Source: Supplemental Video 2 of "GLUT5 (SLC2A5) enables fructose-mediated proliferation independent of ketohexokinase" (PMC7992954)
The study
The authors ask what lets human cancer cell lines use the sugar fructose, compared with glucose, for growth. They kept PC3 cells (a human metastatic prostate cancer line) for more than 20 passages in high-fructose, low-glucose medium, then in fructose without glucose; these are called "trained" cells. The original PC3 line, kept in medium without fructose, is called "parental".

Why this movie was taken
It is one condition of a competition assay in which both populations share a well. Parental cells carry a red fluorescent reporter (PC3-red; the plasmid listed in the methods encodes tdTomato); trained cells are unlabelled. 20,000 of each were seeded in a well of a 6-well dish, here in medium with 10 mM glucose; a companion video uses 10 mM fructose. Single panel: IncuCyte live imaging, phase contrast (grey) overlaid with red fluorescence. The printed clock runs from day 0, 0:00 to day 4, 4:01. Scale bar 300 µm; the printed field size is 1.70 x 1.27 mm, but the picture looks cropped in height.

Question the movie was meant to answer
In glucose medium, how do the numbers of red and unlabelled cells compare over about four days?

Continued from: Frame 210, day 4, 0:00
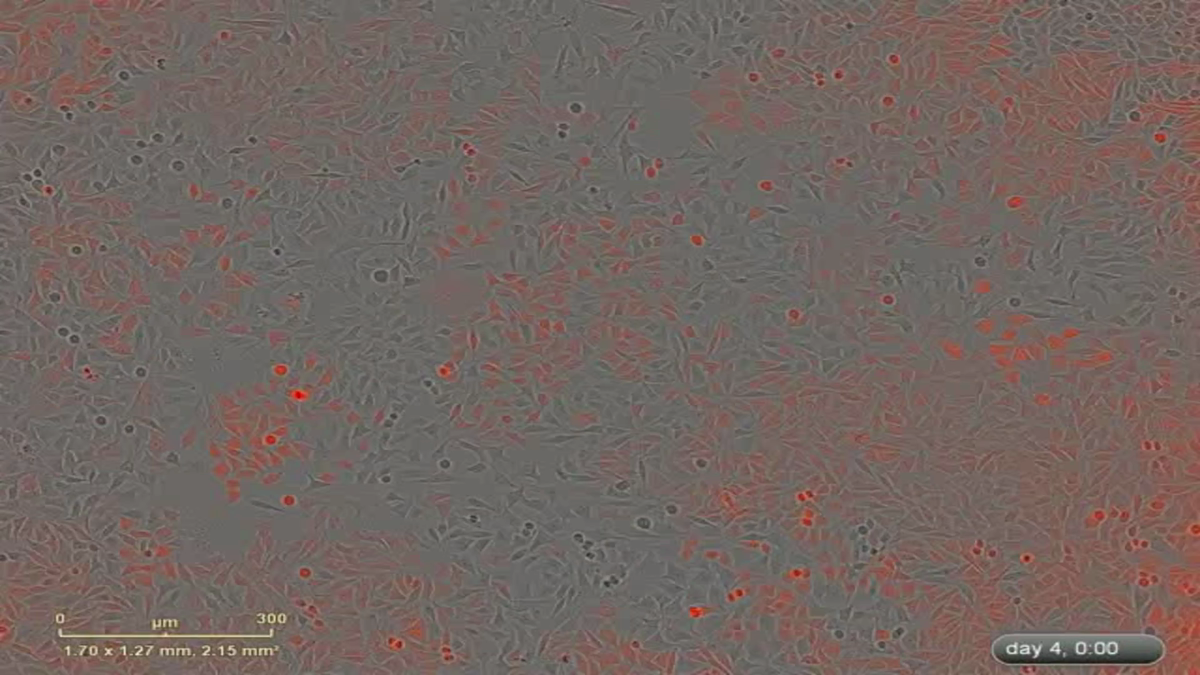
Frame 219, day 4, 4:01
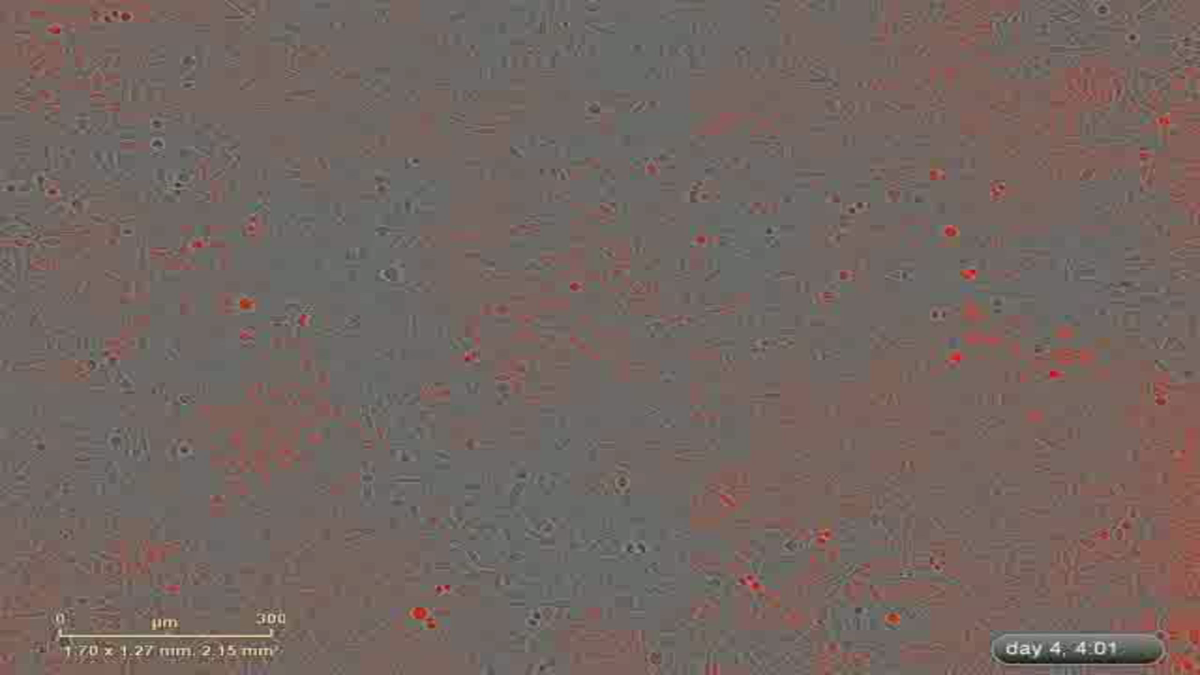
Both lineages are still dividing as the movie ends. The two side-by-side parental doublets at the lower right are replaced by flatter cells within 71 minutes, and the tight trained group nearby has begun to loosen by then, as expected of daughters rebuilding adhesions. The bright left-hand parental family loses its round members by 4:01. In the bright right-hand family, flat at 0:00 and 1:11, about four cells are compact and intense at 4:01, probably entering mitosis.

The unusually large, round trained cell stays round for all four hours, and a large round body was already there at 20:00, so it has probably failed to spread for about eight hours. That favours mitotic arrest, failed division or poor attachment over ordinary mitosis.

Compression hides flat cells at 4:01, so the last usable comparison is 1:11, when abundant parental and trained cells still share a nearly confluent layer. Trained cells have thus kept their capacity to grow in glucose, and neither lineage has visibly excluded the other. A modest difference would need proper counts, and this dish alone cannot reveal any advantage in fructose.

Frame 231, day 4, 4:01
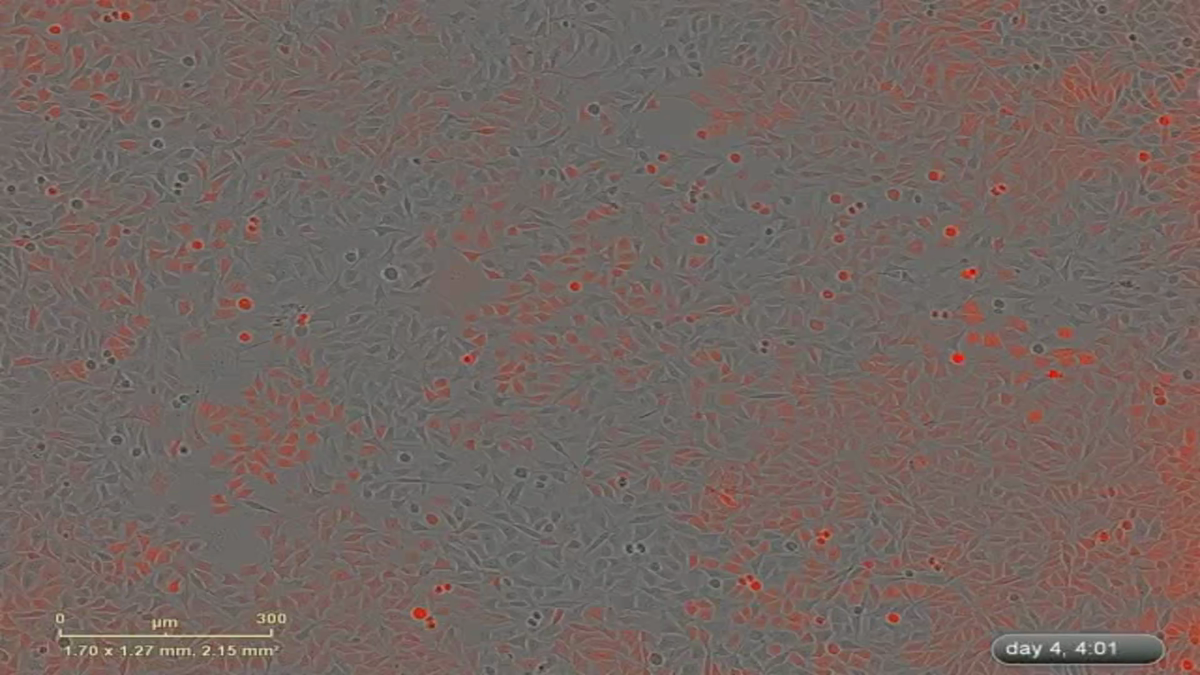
Neither lineage visibly changes, because the clock stays at day 4, 4:01 and the rounded cells hold their places. As compression clears, however, both lineages are seen as a nearly continuous layer of spindles and polygons, so 4:01, rather than 1:11, is the last usable comparison.

Parental cells in the left-hand colony are flat, consistent with having finished their last round of division. In the bright right-hand family, my reading of four cells entering mitosis needs refining: two are clear spheres, one looks like a tight doublet, probably near or past cytokinesis, and one is angular and may not be dividing. Trained spheres and doublets remain scattered too, and a speckled unlabelled body on the left is probably the debris of a dead cell.

Parental-rich areas on the right and trained-rich areas in the centre and left persist side by side. Labelled cells still occupy roughly two fifths of the cell-covered area, about the share they held on day 1, when counts were nearly equal. Both lineages thus proliferated to near confluence in glucose at similar rates, with no winner.

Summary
Parental PC3 cells carrying heritable tdTomato and unlabelled fructose-trained descendants share one glucose medium, so each lineage can be followed by its divisions. Glucose probably supplies both with energy and biosynthetic carbon, but the movie does not measure metabolism.

About 45 cells of each type began attached and well separated. Divisions were visible in both lineages within the first four hours. Dividing cells rounded up, split and re-spread, usually within hours. Each lineage reached about 75 cells by 20:00 and roughly 90 to 100 by day 1, 4:01, implying a net doubling time near one day. Between then and day 3, 12:00 the cell-covered area grew roughly eight- to tenfold, which suggests faster doubling, perhaps 17 to 19 hours, though area is only a proxy for number. Daughters mostly stayed close, so families became colonies by day 2 and merged during day 3, while trained spindles extended into open substrate. By day 4, 4:01 both formed a nearly continuous, patchy layer with a few gaps and scattered mitoses. Crowding and fuel had not stopped division, and only a few unlabelled cells looked dead.

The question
In glucose, parental and trained cells increased at roughly similar rates, and neither displaced the other. Counts at day 0, 0:00 and 20:00 and day 1, 4:01 are nearly equal. After that, labelled cells held roughly two fifths of the cell-covered area through day 3, 12:00 and to the end, so both lineages expanded by similar factors; this measure probably runs low for labelled cells, since day 1 counts were near even. The same measure falls from about two fifths to under a tenth in the companion fructose movie, so a strong winner would have been seen here. A modest lead for either could still be hidden: flat cells crowd together, dim parental cells can pass for trained ones, stricter thresholds for the label drift lower in the dense layer, and founder patches make one field unrepresentative. Training did not abolish growth in glucose, and parental cells grew well in this medium, but one well cannot establish equal fitness or exclude a small labelling cost.

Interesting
1. Related cells often divided nearly together, including central parental sisters by day 0, 16:00 and groups of spheres on day 3. Sister cycle lengths are similar in many cell types (PMC7018508), so they may inherit similar size and cell-cycle regulators. I am fairly confident of the pattern, but not the cause; lineage tracking with a FUCCI reporter, comparing sisters with unrelated neighbours, would test it.

2. One pair of parental sisters, born from a round cell before day 0, 1:11, broke that rule. One waited until between day 2, 4:01 and 8:01 to divide, then her daughters became about four cells by day 3, 0:00. The other, left of the central colony, was still a single, widely spread cell at day 4, 1:11. Polyploidy or senescence could explain this; I am fairly confident that she did not divide. DNA content, EdU and senescence markers would distinguish these.

3. Two parental families stayed unusually tdTomato-bright over several generations, suggesting heritable differences in reporter copy number or expression. I am fairly sure of the persistence. Sorting bright and dim cells, then measuring copy number and growth, would test the cause and any counting bias or labelling cost.

